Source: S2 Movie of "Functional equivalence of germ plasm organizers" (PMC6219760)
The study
The authors work on Bucky ball (Buc), a zebrafish protein that organizes germ plasm, the maternal material that specifies germ cells. Among other experiments, they ask what physical state Buc assemblies have in oocytes and embryos, using 1,6-hexanediol, an aliphatic solvent reported to dissolve hydrogel-like protein condensates but not amyloid-like aggregates.

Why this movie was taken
It is the treated case, paired with an untreated control (S1 Movie). It shows the Balbiani body, the germ plasm-harboring structure of the oocyte, in a living stage Ib oocyte from a transgenic female expressing Buc-GFP under its own promoter. Green is Buc-GFP. Single panel, confocal time-lapse; hexanediol has been added to the medium (5% in the main text; the caption gives no concentration). The yellow clock reads minutes:seconds, from 0 to about 5 min 30 s, over 12 frames (about 30 s apart if evenly spaced). This is the opening part of a longer recording (S4 Movie). Scale bar 20 µm.

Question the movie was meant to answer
Does the Buc-GFP signal of the Balbiani body change in the first minutes of hexanediol exposure, and if so, how?

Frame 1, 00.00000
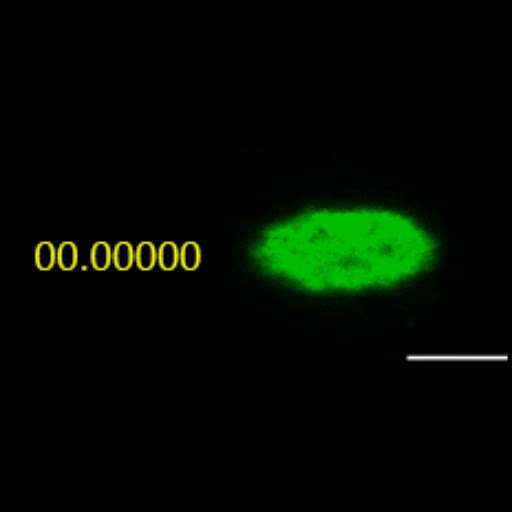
The oocyte has gathered its germ plasm into a Balbiani body, a single large assembly without an enclosing membrane. In zebrafish, work on mutants shows that this structure depends on Buc. It holds germ plasm RNAs and proteins among mitochondria and ER, marks the future vegetal pole, and later disperses at the vegetal cortex, leaving germ plasm for the embryo to inherit. Buc has a prion-like region, and its Xenopus relative Xvelo forms stable amyloid-like networks, so Buc might hold this body together as a solid or as a softer hydrogel. Hexanediol tests this by weakening the hydrophobic contacts that hold many condensates together: a gel should loosen and release Buc, while an amyloid-like matrix should persist.

At time zero the Balbiani body is intact. Buc-GFP fills a compact lens roughly 37 by 16 µm, and the surrounding cytoplasm is almost dark, so nearly all detectable Buc is in the assembly. Its margin is slightly ragged, and small dim pockets interrupt the matrix, probably where mitochondria or other organelles exclude Buc. Much of the interior looks close to display saturation, so a modest early loss of Buc could go unseen there; the edge and the pockets should be more sensitive indicators.

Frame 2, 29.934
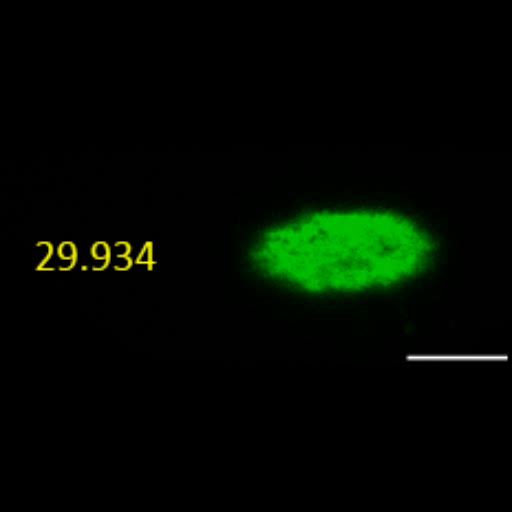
The Balbiani body already loses Buc-GFP in the first half minute, while holding together as one assembly. Its total signal drops by about 7%, and the near-saturated area shrinks by almost half. Because saturation hides loss from the brightest matrix, the true decline may be larger. The blunter end changes most: its dense edge draws in by roughly 1 µm and the pocket beside it looks broader, while the sparser tip's pockets also become plainer. No Buc-GFP appears in the surrounding cytoplasm, although protein diluted through such a large cell could fall below detection.

Bleaching is an unlikely main cause. In the paired untreated oocyte the outline and unsaturated rim stay within about 1% over a matching interval, though its illumination may have differed. Hexanediol is small and membrane-permeant, so it has probably reached the body and begun to weaken Buc contacts, but a focus shift could also thin the edge. In cultured cells, gel-like GFP-MxA condensates disassemble within 1-2 minutes in 5% hexanediol (PMC9655878). A slowly dissolving gel and a more resistant network both remain possible here.

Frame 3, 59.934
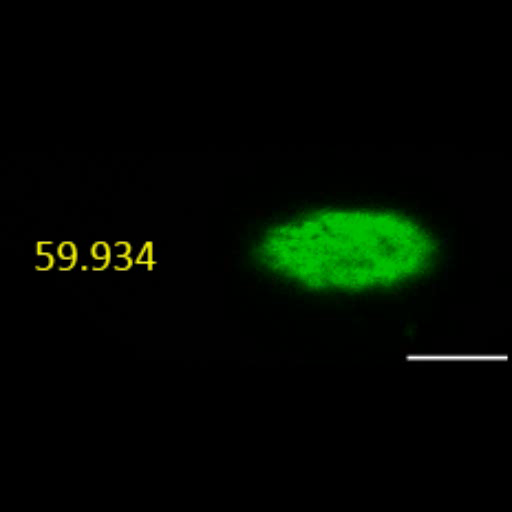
The Balbiani body remains one coherent assembly at one minute, but Buc-GFP keeps declining, by another 7% or so, most strongly at the sparser tip. The dense edge there draws in by about 1.4 µm. Around half a micrometre of that is the whole body moving toward its blunter end, whose edge advances by the same amount, so roughly 1 µm reflects fading of the tip. The long margin facing away from the flatter side moves mainly with the body. Loss at the tip would fit hexanediol weakening Buc contacts first where the matrix is thin and exposed, with escaped protein too dilute to detect.

Several interior pockets stay in nearly the same arrangement, so the matrix is neither flowing nor breaking apart. The pocket near the blunter end looks broader again, but even dimming of a partly saturated matrix would also enlarge a dim patch, so this is not yet firm evidence of a gel opening around its pores. A slight tilt or focus drift could contribute to the loss at the tip.

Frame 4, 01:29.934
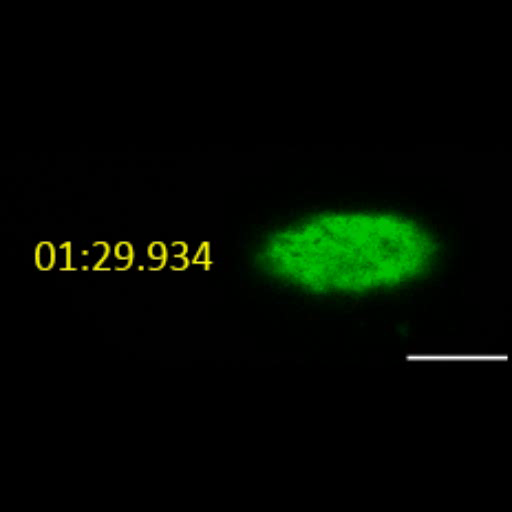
The Balbiani body is still one cohesive assembly at a minute and a half, but Buc-GFP now looks thinner through its interior as well as at its edge. Total signal drops by roughly another 6%, and the near-saturated area halves again. The matrix is more mottled, with dim patches more extensive through the centre and toward the sparser tip, where the margin remains faint. This would fit hexanediol reaching deeper and loosening Buc contacts. Part of the mottling may be texture that saturation concealed before, because any overall dimming brings a clipped core into visible range.

The main pockets keep roughly their arrangement, and the body shifts by less than 1 µm, so Buc is not flowing or rounding up like a liquid. The untreated body shows no comparable fading over this time, so general bleaching is a weak explanation unless the illumination differed. Any dissolution is gradual, within a scaffold that still holds, and no released Buc-GFP is detectable in the cytoplasm.

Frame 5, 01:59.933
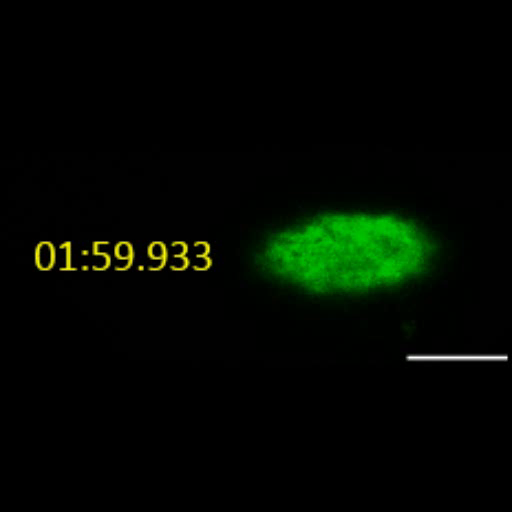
The Balbiani body keeps its lens shape at two minutes while Buc-GFP declines by about another 8% across it. Tapered, central and blunter regions all lose a similar share, and the visible margins draw in only slightly. The pockets near both ends stay in place and remain about as sharp as before. The pocket near the blunter end has not widened in this interval.

Such even loss suits hexanediol having spread through the body and loosening Buc contacts throughout, with some protein leaving while the rest of the scaffold holds. It could also come from hexanediol dimming GFP itself, or from the plane moving away from the thickest part of the body, since neither requires Buc to leave.

The assembly neither fragments nor rounds up, and the surrounding cytoplasm shows no general rise in Buc-GFP. Much of the Buc network evidently withstands two minutes of exposure, which argues against liquid-like rapid dissolution but not against a slowly softening gel.

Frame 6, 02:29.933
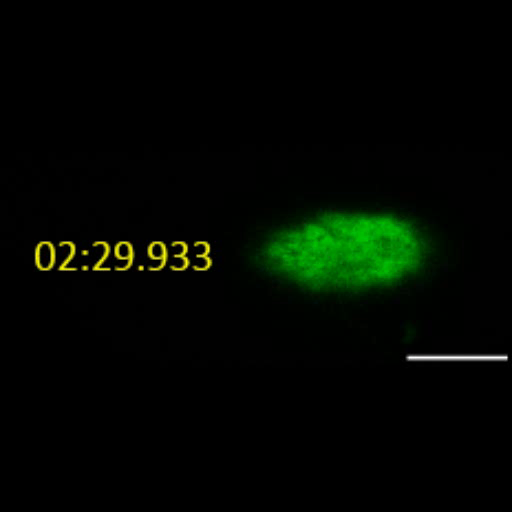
The Balbiani body takes its largest drop in Buc-GFP so far, losing about 14% of its total signal in half a minute, mostly from the periphery. Fading runs around nearly the whole rim: the blunter end's margin draws in by roughly 1 to 1.5 µm, the tapered end loses about a seventh of its signal, and the long margin facing away from the flatter side dims again. The bright central patches lose much less. Hexanediol could be freeing Buc where the matrix meets the cytoplasm. However, a small move of the focal plane toward a narrower level of the body would also thin the rim all round, and the outline is slightly less sharp, so this step need not all be dissolution.

Dense patches and pockets shift by only about a quarter of a micrometre, so contraction or displacement explains little of the retreat. The scaffold keeps its internal pattern without fragmenting or rounding up, and no released Buc-GFP is detectable nearby. Gradual loss at the edge fits a slowly dissolving gel better than unchanged persistence, provided the focal plane was stable.

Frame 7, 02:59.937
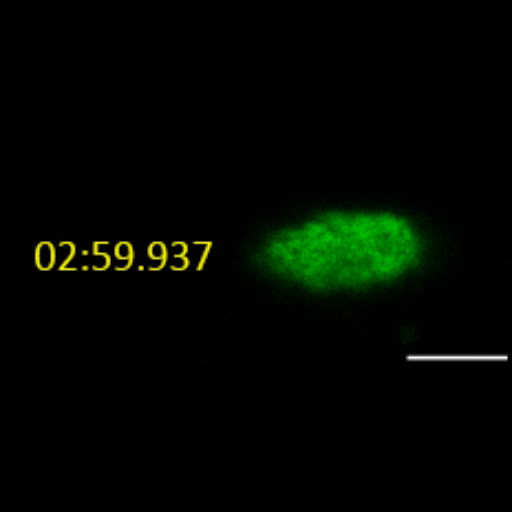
The Balbiani body loses Buc-GFP from its interior rather than its edge in this interval, and more slowly. Total signal drops by about 6%, the bright matrix of the central and blunter regions fades by around 7%, and the visible area hardly changes. Parts of the tapered end's margin even regain signal. Hexanediol is probably still loosening Buc contacts inside the matrix, including where it had been densest. The pocket near the blunter end and the dim band along the long margin stay about as wide as they were, so loss is not opening the pre-existing gaps here.

The partial return of the rim shows that some of the preceding peripheral fading came from tilt or a small focal shift, since Buc would hardly rejoin the margin while the interior is losing it. The body drifts by about half a micrometre with its dense patches in register. The scaffold keeps its outline and the cytoplasm shows no detectable gain, so a connected Buc network remains assembled at three minutes.

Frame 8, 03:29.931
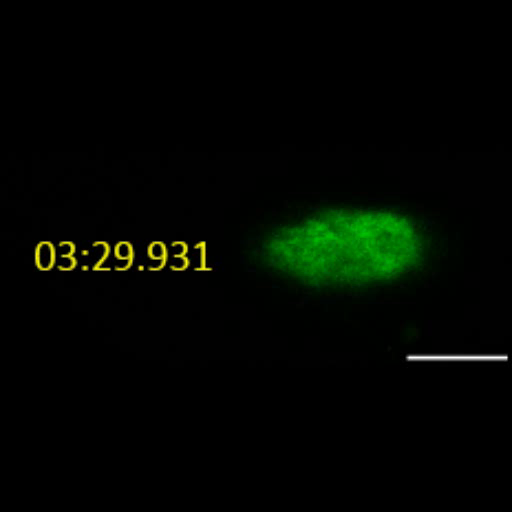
The Balbiani body resumes faster, uneven thinning at three and a half minutes, losing about 11% of its Buc-GFP. The tapered end and the adjoining part of the long margin facing away from the flatter side fade most, by around 14% or more, against about 8% in the blunter half. Initially brighter matrix keeps a larger share of its signal than dim matrix. Hexanediol is probably loosening the weakly packed regions first, leaving denser Buc clusters better connected. Bleaching should dim all regions by a similar proportion, so the pattern leans toward local loss, although a small tilt of the tapered end out of the focal plane could produce it.

The dense patches hold their positions to within about half a micrometre, so the remaining network is not flowing. The pocket near the blunter end still has not clearly widened. A connected Buc scaffold remains, with no detectable cytoplasmic gain, consistent with slow, partial softening but not yet proof of a gel.

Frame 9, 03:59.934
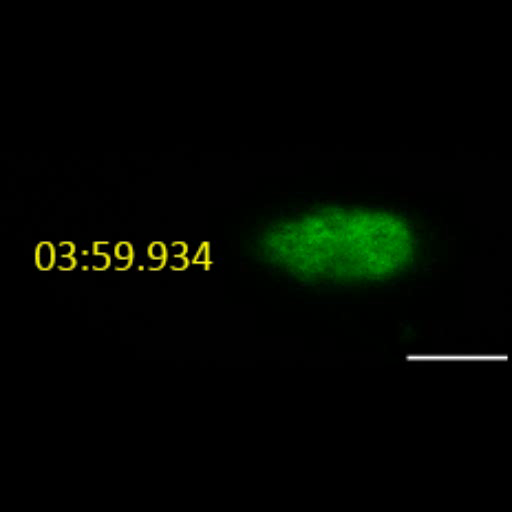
The Balbiani body shifts as a unit while its Buc-GFP keeps dimming, by about 12% in this half minute. Its internal pattern moves by nearly 1 µm toward the tapered end. That end advances by only about half a micrometre, while the blunter end retreats by roughly 1.5 µm, so displacement explains most of the blunter end's retreat and both ends also fade or shorten a little. Swelling or softening of the oocyte could have moved the body, but so could stage drift, so the movement reveals little about the scaffold's mechanics.

Dense patches along the flatter margin fade by about as much as the matrix between them, so contrast within the body hardly changes. That weakens the case for selective loss from thin regions alone. Hexanediol may be loosening contacts in dense Buc as well, but quenching of GFP or movement out of the focal plane would produce similar broad dimming.

The pocket near the blunter end has changed shape without clearly widening, and no Buc-GFP gain is detectable in the cytoplasm. Slow partial dissolution remains plausible, with a connected network surviving at four minutes.

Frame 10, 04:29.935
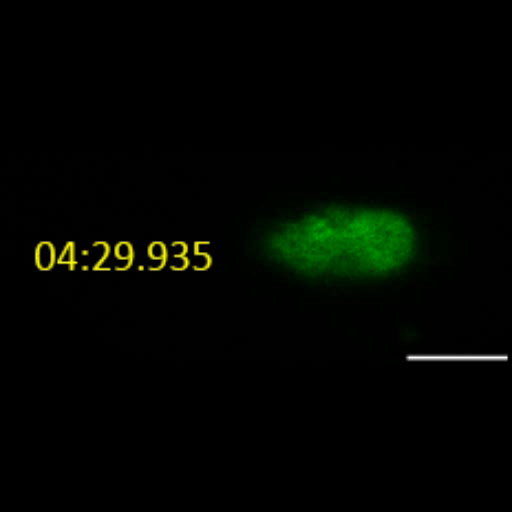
The Balbiani body loses another 15% or so of its Buc-GFP, now from all regions in nearly equal proportion. The broad, rounded end dims by about 12%, much like the middle, and only the outermost tapered end loses more. Hexanediol is probably loosening dense and sparse Buc alike at this stage, although quenching of GFP or movement out of focus would also dim the body broadly.

A dim zone reaching inward from one long margin has become easier to see, leaving two brighter regions joined by a thinner matrix. Since the middle fades no faster than the rounded end overall, this pattern mainly exposes an existing difference in Buc density. The tapered edge falls back by roughly 1 to 1.2 µm, but the internal pattern moves about 0.6 µm the same way, so roughly half of that retreat is displacement.

The dense patches remain recognisable, neither flowing nor separating, and the cytoplasm shows no detectable Buc-GFP gain. This fits gradual, partial loss from a scaffold that stays connected, without identifying a resistant region.

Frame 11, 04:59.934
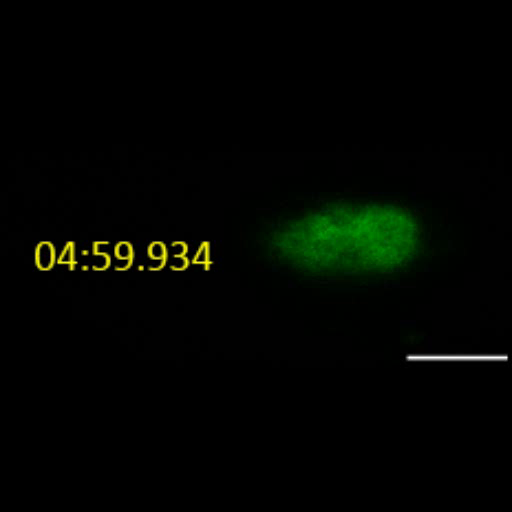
The Balbiani body keeps losing Buc-GFP, about 11% in this half minute, with the tapered end fading fastest. That end loses around 15%, whereas the rounded half loses about 8%, less than in the preceding interval. Hexanediol may be extracting Buc more readily from the thinner tapered matrix, but a tilt that takes this end out of the focal plane would give the same gradient.

The body also moves nearly 1 µm, partly toward its rounded end and partly toward its flatter side. This accounts for close to half of the tapered edge's 1.6 µm retreat and for most of the apparent drawing-in of the opposite long margin. Its detectable length is now roughly 28 µm, against about 38 µm at the start, though dimming alone pulls in a visible edge.

The two brighter regions remain joined, without rounding up or separating, and the cytoplasm shows no detectable gain. Progressive loss without flow is compatible with a slowly dissolving gel, while substantial Buc remains assembled at five minutes.

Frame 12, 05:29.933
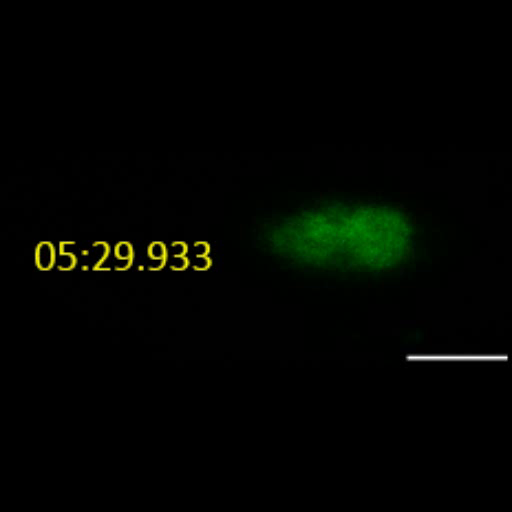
The Balbiani body continues to lose Buc-GFP while staying in one piece. Total signal drops by about 16% in this half minute, most strongly at the tapered end, so the loss shows no sign of stopping. A dim cleft between the two brighter regions is more evident along one long margin. Hexanediol is probably still loosening the matrix, though tilt or defocus could contribute.

The body also moves about 1.2 µm toward its tapered end, and both ends shift that way. Its detectable length shortens by only 0.5 to 1 µm, to roughly 27 to 28 µm, so shortening has slowed and some of the tapered end's earlier retreat was movement or tilt.

Over five and a half minutes, the visible Buc-GFP signal has dropped by roughly 70% without flow, rounding up or detectable accumulation in the cytoplasm. The untreated body keeps its outline and rim brightness over the same time, so the decline is probably linked to hexanediol rather than routine bleaching. This suits partial dissolution of a gel better than a fully resistant amyloid-like matrix, but focal drift and direct dimming of GFP are not excluded, and a connected Buc scaffold remains.

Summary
The Balbiani body gathers germ plasm into one assembly without a membrane, and mutant work shows that zebrafish need Buc to form it (PMC5605089). Hexanediol tests whether weak, largely hydrophobic contacts hold Buc there. At time zero, Buc-GFP fills a compact lens of about 37 by 16 µm, near display saturation and interrupted by small pockets. Decline begins in the first half minute, with about 7% of the signal lost, and never pauses: roughly 20% is gone by 1:30, 40% by 3:00 and 70% by 5:30. These are probably underestimates because saturation hides early loss. Dense regions dim along with sparse ones, while the tapered end tends to fade faster. At 5:30 the body is soft-edged and about 27 to 28 µm long, with two brighter regions joined across a thinner middle. The assembly neither flows nor breaks apart, and no general cytoplasmic rise appears. Hexanediol is probably loosening the network, but some of the apparent shrinkage reflects dimming of the visible edge, movement of the body and changes of focal plane.

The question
Yes, the signal changes: Buc-GFP dims progressively and occupies a smaller detectable area, while a connected assembly persists. Comparing 0:00 with 3:00 and 5:30 shows this best. The untreated control keeps its outline and unsaturated rim within about 1% over the same time, so a loss of this size is not expected from bleaching alone. The control is a single, heavily saturated body whose illumination may have differed. The movie therefore supports a hexanediol-linked decline, in keeping with a partly soluble gel, but cannot separate release of Buc from quenching of GFP or movement out of the plane.

The longer recording, which skips from 5:00 to 31:30, shows that loss does not go to completion. The body is similar in size and brightness at 31:30, and its visible section then broadens to nearly its starting area by about 65 minutes. It remains much dimmer than at the start, with a rim about as bright as its interior, and persists for almost three hours. The apparent shrinkage is thus not lasting, whereas the dimming largely is. Some gel-like assemblies resist hexanediol (PMC11736011), so this residue does not demonstrate an amyloid-like core.

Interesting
First, Buc-GFP ends in two brighter regions separated by a dim cleft at 5:30. The cleft is still clear at about 31 minutes in the longer recording, but no longer divides the body by about 45 minutes as its section broadens. It may reflect a surface groove, organelles that thin Buc, or the level at which the body is cut, rather than permanent domains. Confidence is moderate for the cleft and low for its cause; z-stacks with mitochondrial and RNA labels would test it.

Second, the flatter margin stays nearly in place while the opposite one draws in by about 5 µm. The internal pattern moves roughly 2 µm toward the flatter side, so displacement explains much of this asymmetry, and both margins retreat relative to the matrix. Hexanediol may shift or deform the oocyte as it acts; cell shrinkage under hexanediol is reported elsewhere (PMC8369800). Simple shrinkage would concentrate Buc-GFP, not dim it. Confidence is moderate for the displacement and low for its cause; volumetric imaging with oocyte landmarks would help.

Third, a very faint spot outside the body brightens over the first minute and a half, then fades and broadens as the body and spot move slightly apart. This suggests movement in depth or deformation of the tissue during the recording. The spot could be a separate Buc granule or autofluorescence. Confidence is very low, since it is near the compression limit; non-transgenic oocytes and z-stacks would distinguish these.

